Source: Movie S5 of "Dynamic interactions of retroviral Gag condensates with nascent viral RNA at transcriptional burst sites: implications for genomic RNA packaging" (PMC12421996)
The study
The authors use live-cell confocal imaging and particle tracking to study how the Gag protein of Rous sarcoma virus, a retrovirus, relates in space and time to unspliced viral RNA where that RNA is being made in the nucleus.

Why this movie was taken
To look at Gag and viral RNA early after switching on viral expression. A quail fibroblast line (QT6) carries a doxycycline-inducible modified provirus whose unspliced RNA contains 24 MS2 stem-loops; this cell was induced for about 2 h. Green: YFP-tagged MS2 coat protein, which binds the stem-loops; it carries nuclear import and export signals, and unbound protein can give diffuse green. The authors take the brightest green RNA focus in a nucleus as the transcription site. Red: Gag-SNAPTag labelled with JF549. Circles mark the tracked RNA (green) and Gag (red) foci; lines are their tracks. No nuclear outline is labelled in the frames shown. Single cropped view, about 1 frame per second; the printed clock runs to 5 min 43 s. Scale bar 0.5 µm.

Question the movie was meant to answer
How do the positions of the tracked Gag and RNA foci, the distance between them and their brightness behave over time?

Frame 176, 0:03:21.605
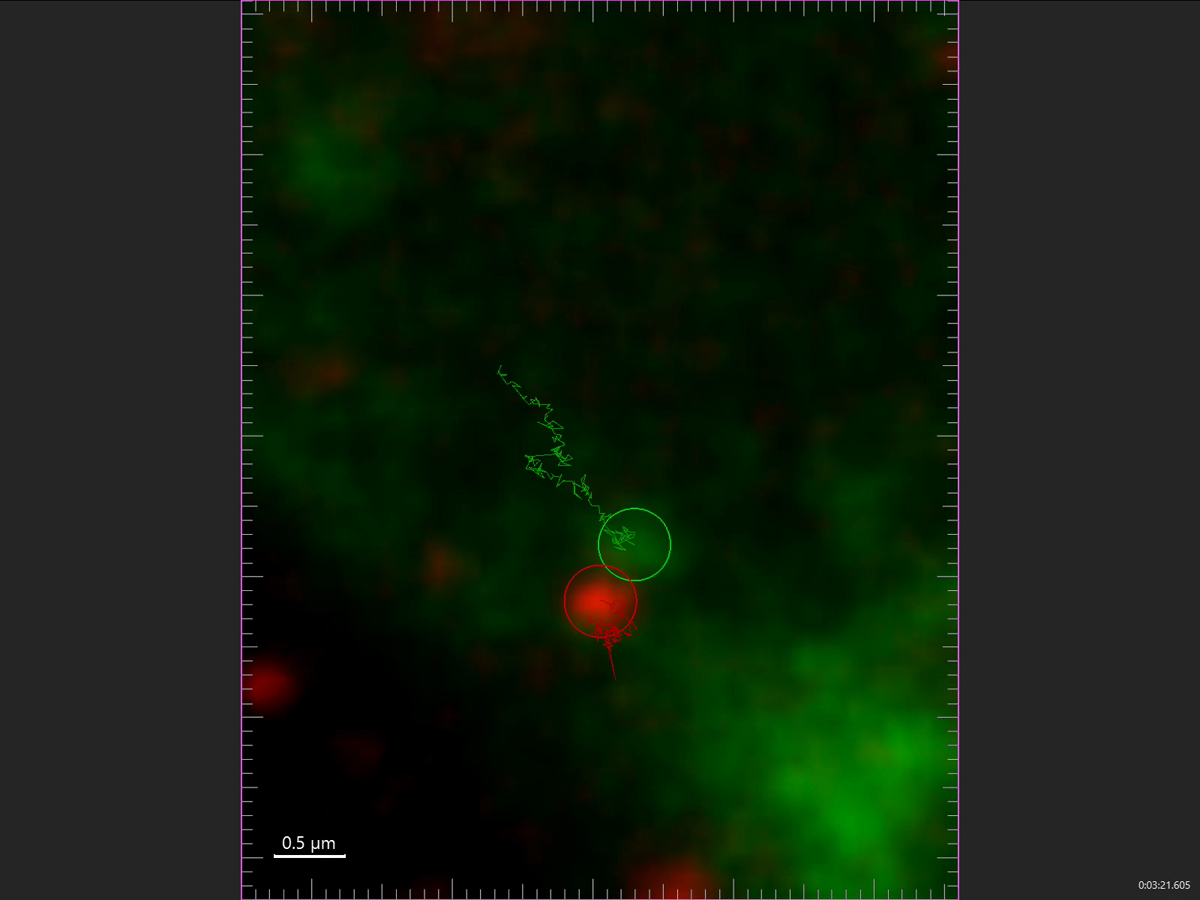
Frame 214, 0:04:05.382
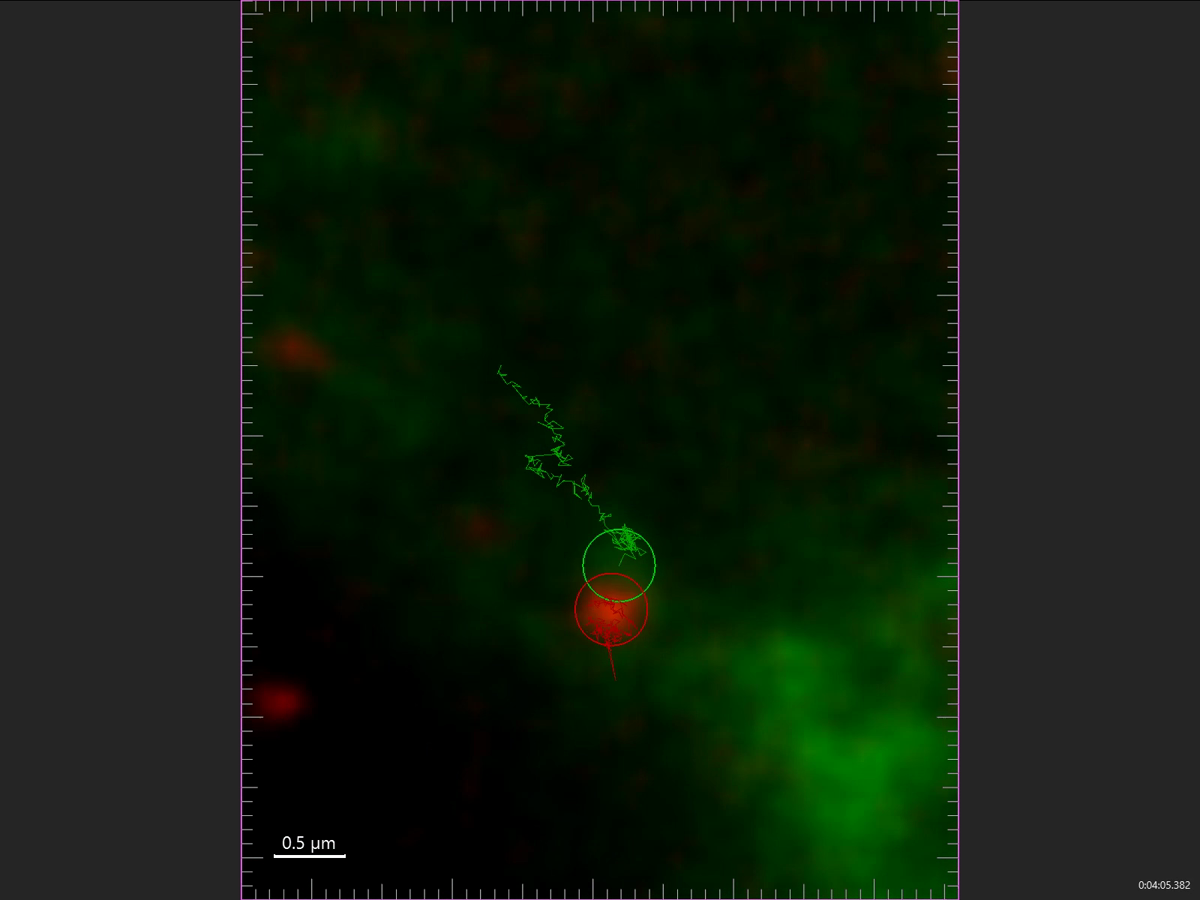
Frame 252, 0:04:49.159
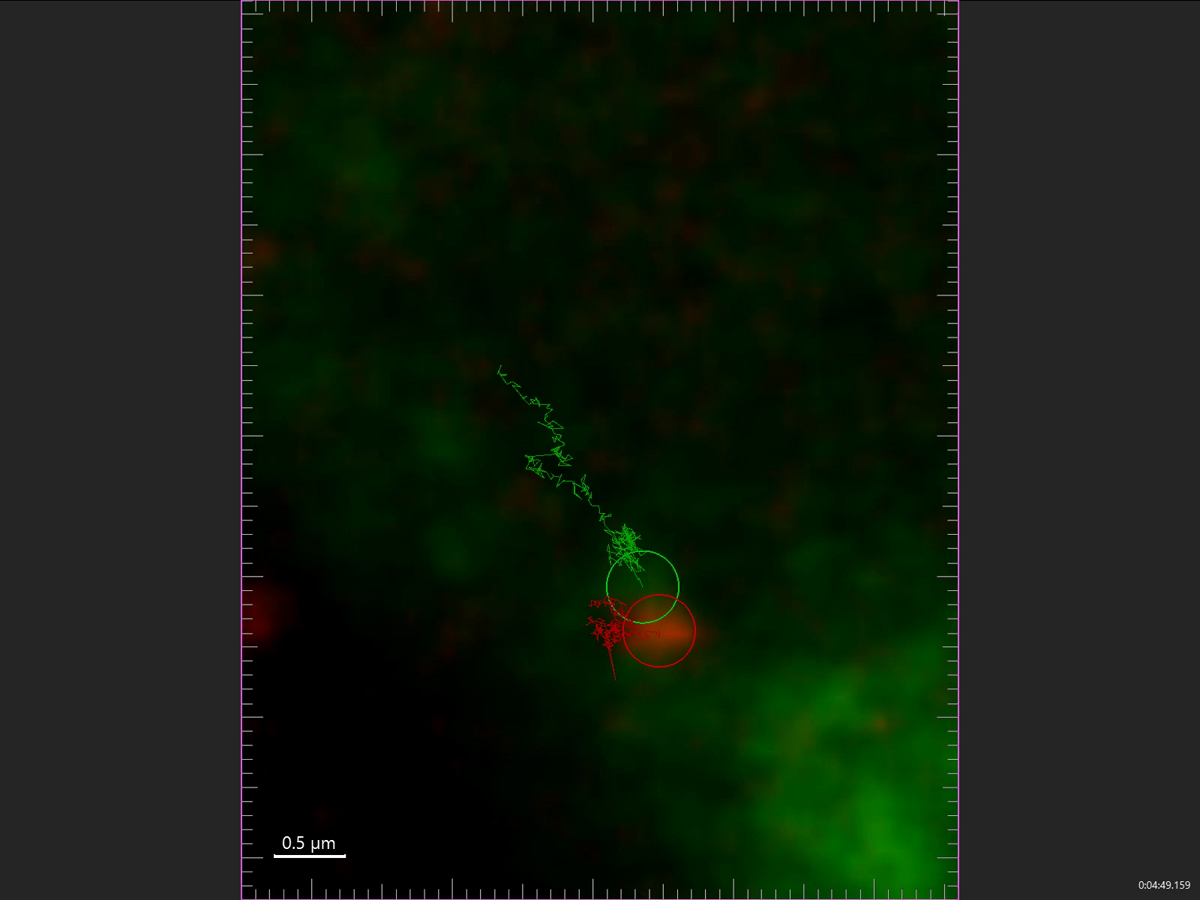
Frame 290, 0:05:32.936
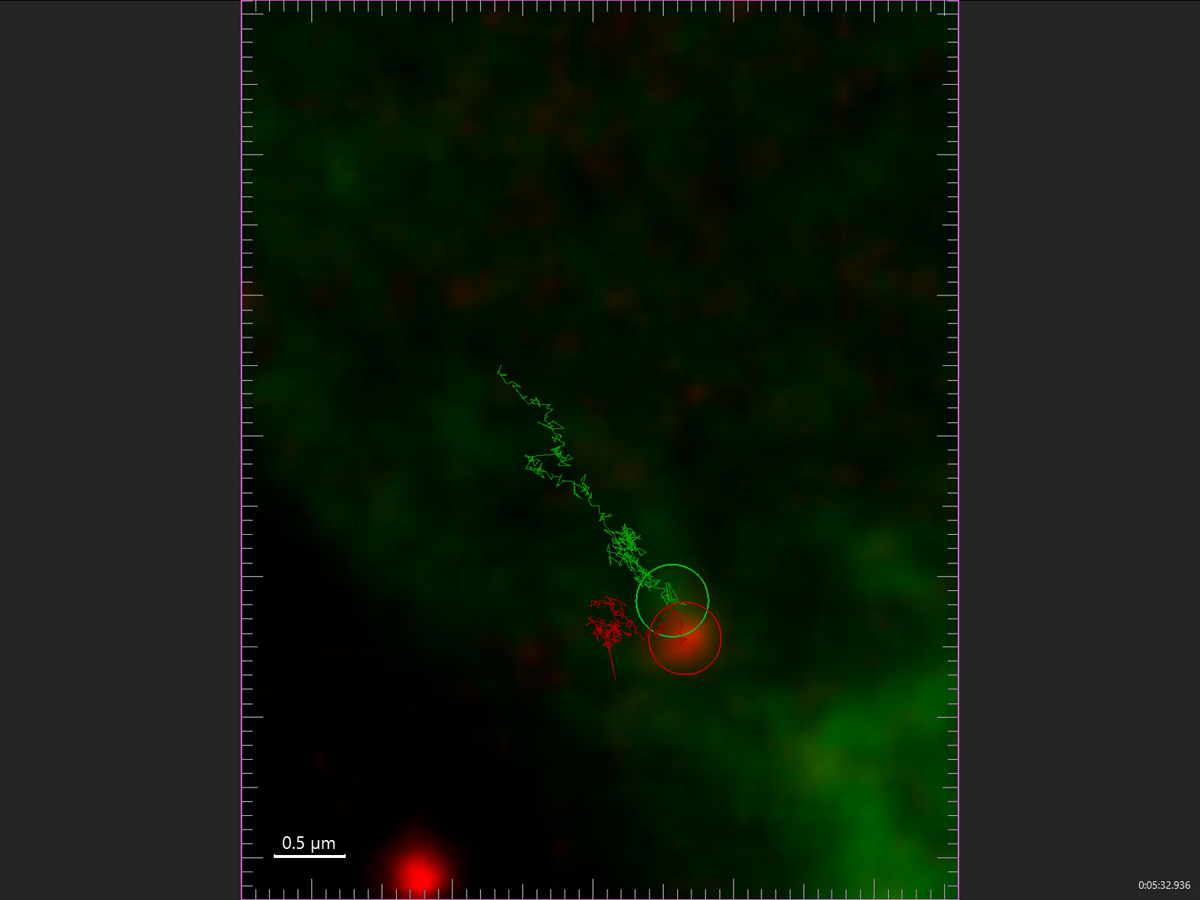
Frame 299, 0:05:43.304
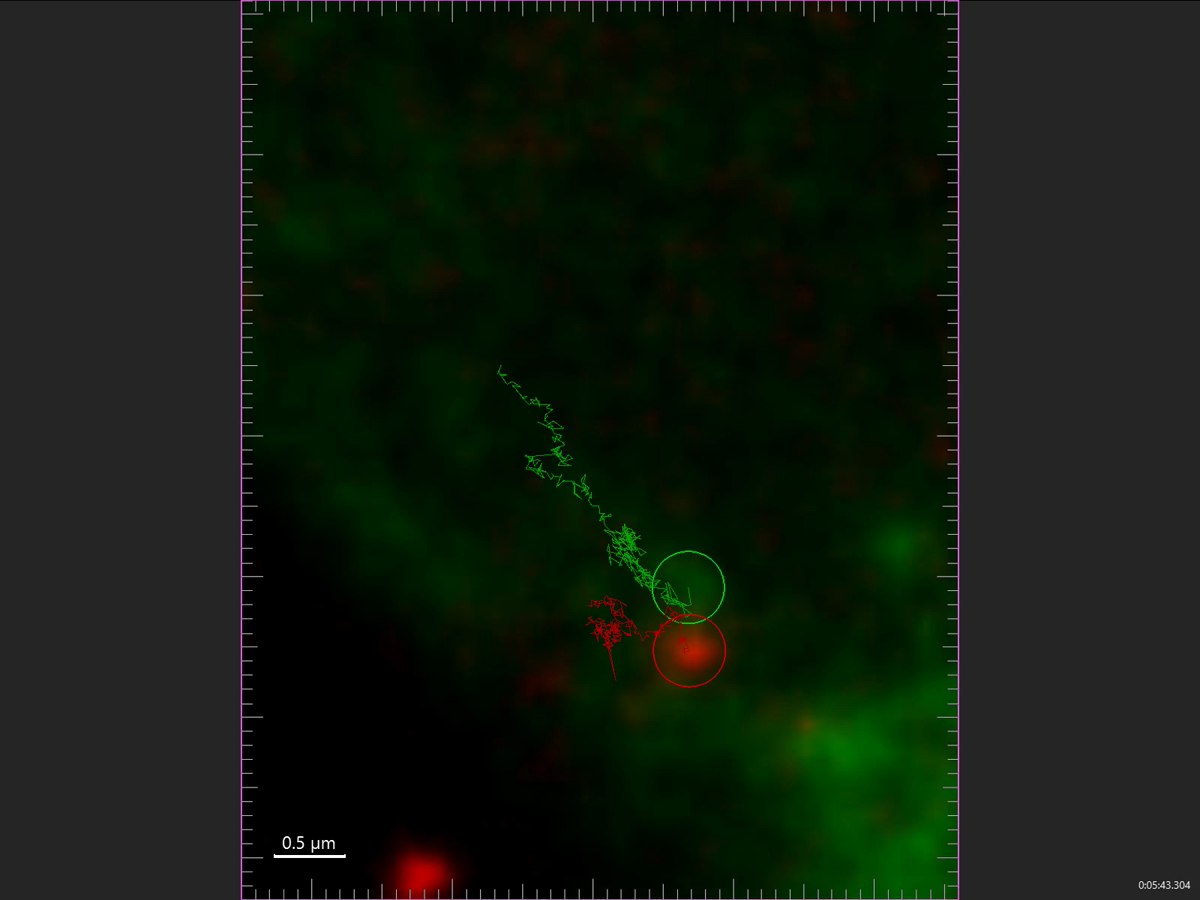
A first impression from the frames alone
Gag switches from staying in place to moving with the RNA once they are within about half a micron. Seen: up to about frame 222 RNA travels roughly 1.5 µm while Gag shows almost no net displacement. From then to the end both move about 0.5 µm in nearly the same direction, and Gag leaves its dense knot of track for the first time. Individual steps still do not match. Inference: Gag may have changed what it is anchored to, from something outside the moving nucleus to the nucleus or its chromatin, or to a loose RNA tether. Matched net drift with unmatched jitter fits a flexible tether or a shared compartment better than a rigid complex. This switch says more about coupling than distance alone does.

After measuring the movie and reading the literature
Viral protein stays put until nucleus reaches it
In this one cell, a viral protein spot sat almost still while the nucleus, carrying the viral RNA, slid about 1.5 µm towards it; after a pause of about a minute at the nuclear edge, the spot and the nucleus drifted the same general way by about half a micron.

In one cell, one Gag focus did what the first reader described; why it did so is untested, and the proposed link to RNA is the weaker part.

For 221 frames Gag goes nowhere on balance (net 0.03 µm) while the RNA travels 1.48 µm. In frames 222-299 they move 0.51 and 0.53 µm, 23 degrees apart. Reading Gag from the red signal itself agrees. Against this: a drift as large as Gag's would appear somewhere in a movie this long in 16-23% of resampled tracks. Size alone proves nothing; timing and direction carry the case.

The plainest reading is that the nucleus moves. In the approach phase a second RNA focus, nuclear texture and the coat-protein border all shift the same way as the tracked RNA, while Gag stays. The border is at about Gag's height by frames 151-160. So most of the fall in distance, which the paper words as Gag moving toward the burst, is the nucleus coming to Gag. The paper plots distance and intensity, not position, and the Methods passage describes no correction for nuclear motion here.

The nucleus then pauses, by the RNA's measure; texture is inconclusive there. When it moves again, Gag moves too. Texture away from the RNA foci gives (0.34,0.26) µm, RNA (0.34,0.29) and Gag (0.45,0.03): a match for nucleus and RNA, only a rough one for Gag. An outer Gag focus and the cell edge do not share the drift, so the stated refuter was not met, although those foci are distant. Because of the pause, coupling could have begun anywhere in frames 151-222; 'within half a micron' is not shown to be the trigger.

An RNA tether is not needed. Small steps do not correlate, separation ranges 0.11-0.60 µm, and the paper's distance curve, which outlasts the movie, rises to about 0.7-0.9 µm. Whether Gag is inside the nucleus, on its envelope or being pushed cannot be told: signal above nuclear level touches the Gag ring throughout, and there is one optical plane.

None of the 4 other movies opened shows a matching event in the frames sampled. That nuclear motion overlays particle tracks is long known (PMC535927). What is left as new is narrow: this published entry event looks different in the nucleus's own frame. A lamina label, z-stacks and more events would decide it.

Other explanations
1. Coincidental wander of a loosely confined Gag (about 25%). For: one event; P 0.16-0.23 for a drift this large somewhere in the movie; y mismatch. Against: largest drift coincides in time and rough direction with nuclear motion; P<=0.0005 for size plus direction in the chosen window, which is optimistic.
2. Loose RNA tether (about 10%). For: similar net drift at short range. Against: uncorrelated fine steps, separation 0.11-0.60 µm; foci-free nuclear texture drifts too; the paper's Fig. 4B, to about 470 s, shows distance rising to about 0.7-0.9 µm.
3. Whole-field or stage drift, or something else (about 10%; drift alone <5%). Against drift: outer Gag and cell edge.
Sub-question inside the best reading, undecided: is Gag inside the nucleus, on its envelope, or outside and pushed? Signal more than twice nuclear green reaches the edge of the Gag ring in nearly every block, and its lower and lower-right sides stay about 1.5-2.7 times nuclear green late in the movie, so Gag is at the border, not clearly within. Gag above or below the nucleus is also possible in a single plane.

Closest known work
Nearest opened: PMC12421996 (source): same event, reports proximity and entry. Left as new: Gag stays still, the nucleus does most of the moving, and Gag drifts only after the edge arrives.
PMC7157774 (opened, passages): same virus; Gag and viral RNA move together as one co-localised complex out through the envelope. Differs: co-localised export rather than a loose pair; it says mobility and directionality still need measuring.
PMC535927 (opened, passages): cell translocation, rotation and deformation overlay true nuclear particle motion and must be registered out. Same principle; different particles, no nuclear arrival.
PMC7696413 (abstract only): HIV-1 Gag with unspliced RNA at transcription sites. PMC5773500 (abstract only): parvovirus capsids move differently on the two sides of the envelope.
Searches returned no still cytoplasmic particle overtaken by a moving nucleus and then carried with it; the search covers only open titles and abstracts.

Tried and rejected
First ring detection failed at frame 1 (crop too small); redone. Column-wise border and row-wise cell edge were noisy with missing values; cell edge redone along its normal. First measurement of Gag's distance to bright cytoplasm (0.01-0.23 µm) counted the drawn green ring, track and RNA focus as cytoplasm; withdrawn and replaced by a masked version, which only shows bright signal at the edge of the Gag ring throughout. Texture registration first included RNA foci; redone without them and validated. Peak near (2.61,3.83) from frame 263 is the drawn Gag track. Short-lag correlation found nothing, but tracker jitter would hide weak coupling. S1 and S4 blob tracking too coarse for controls. Significance of drift size withdrawn after the any-window test.

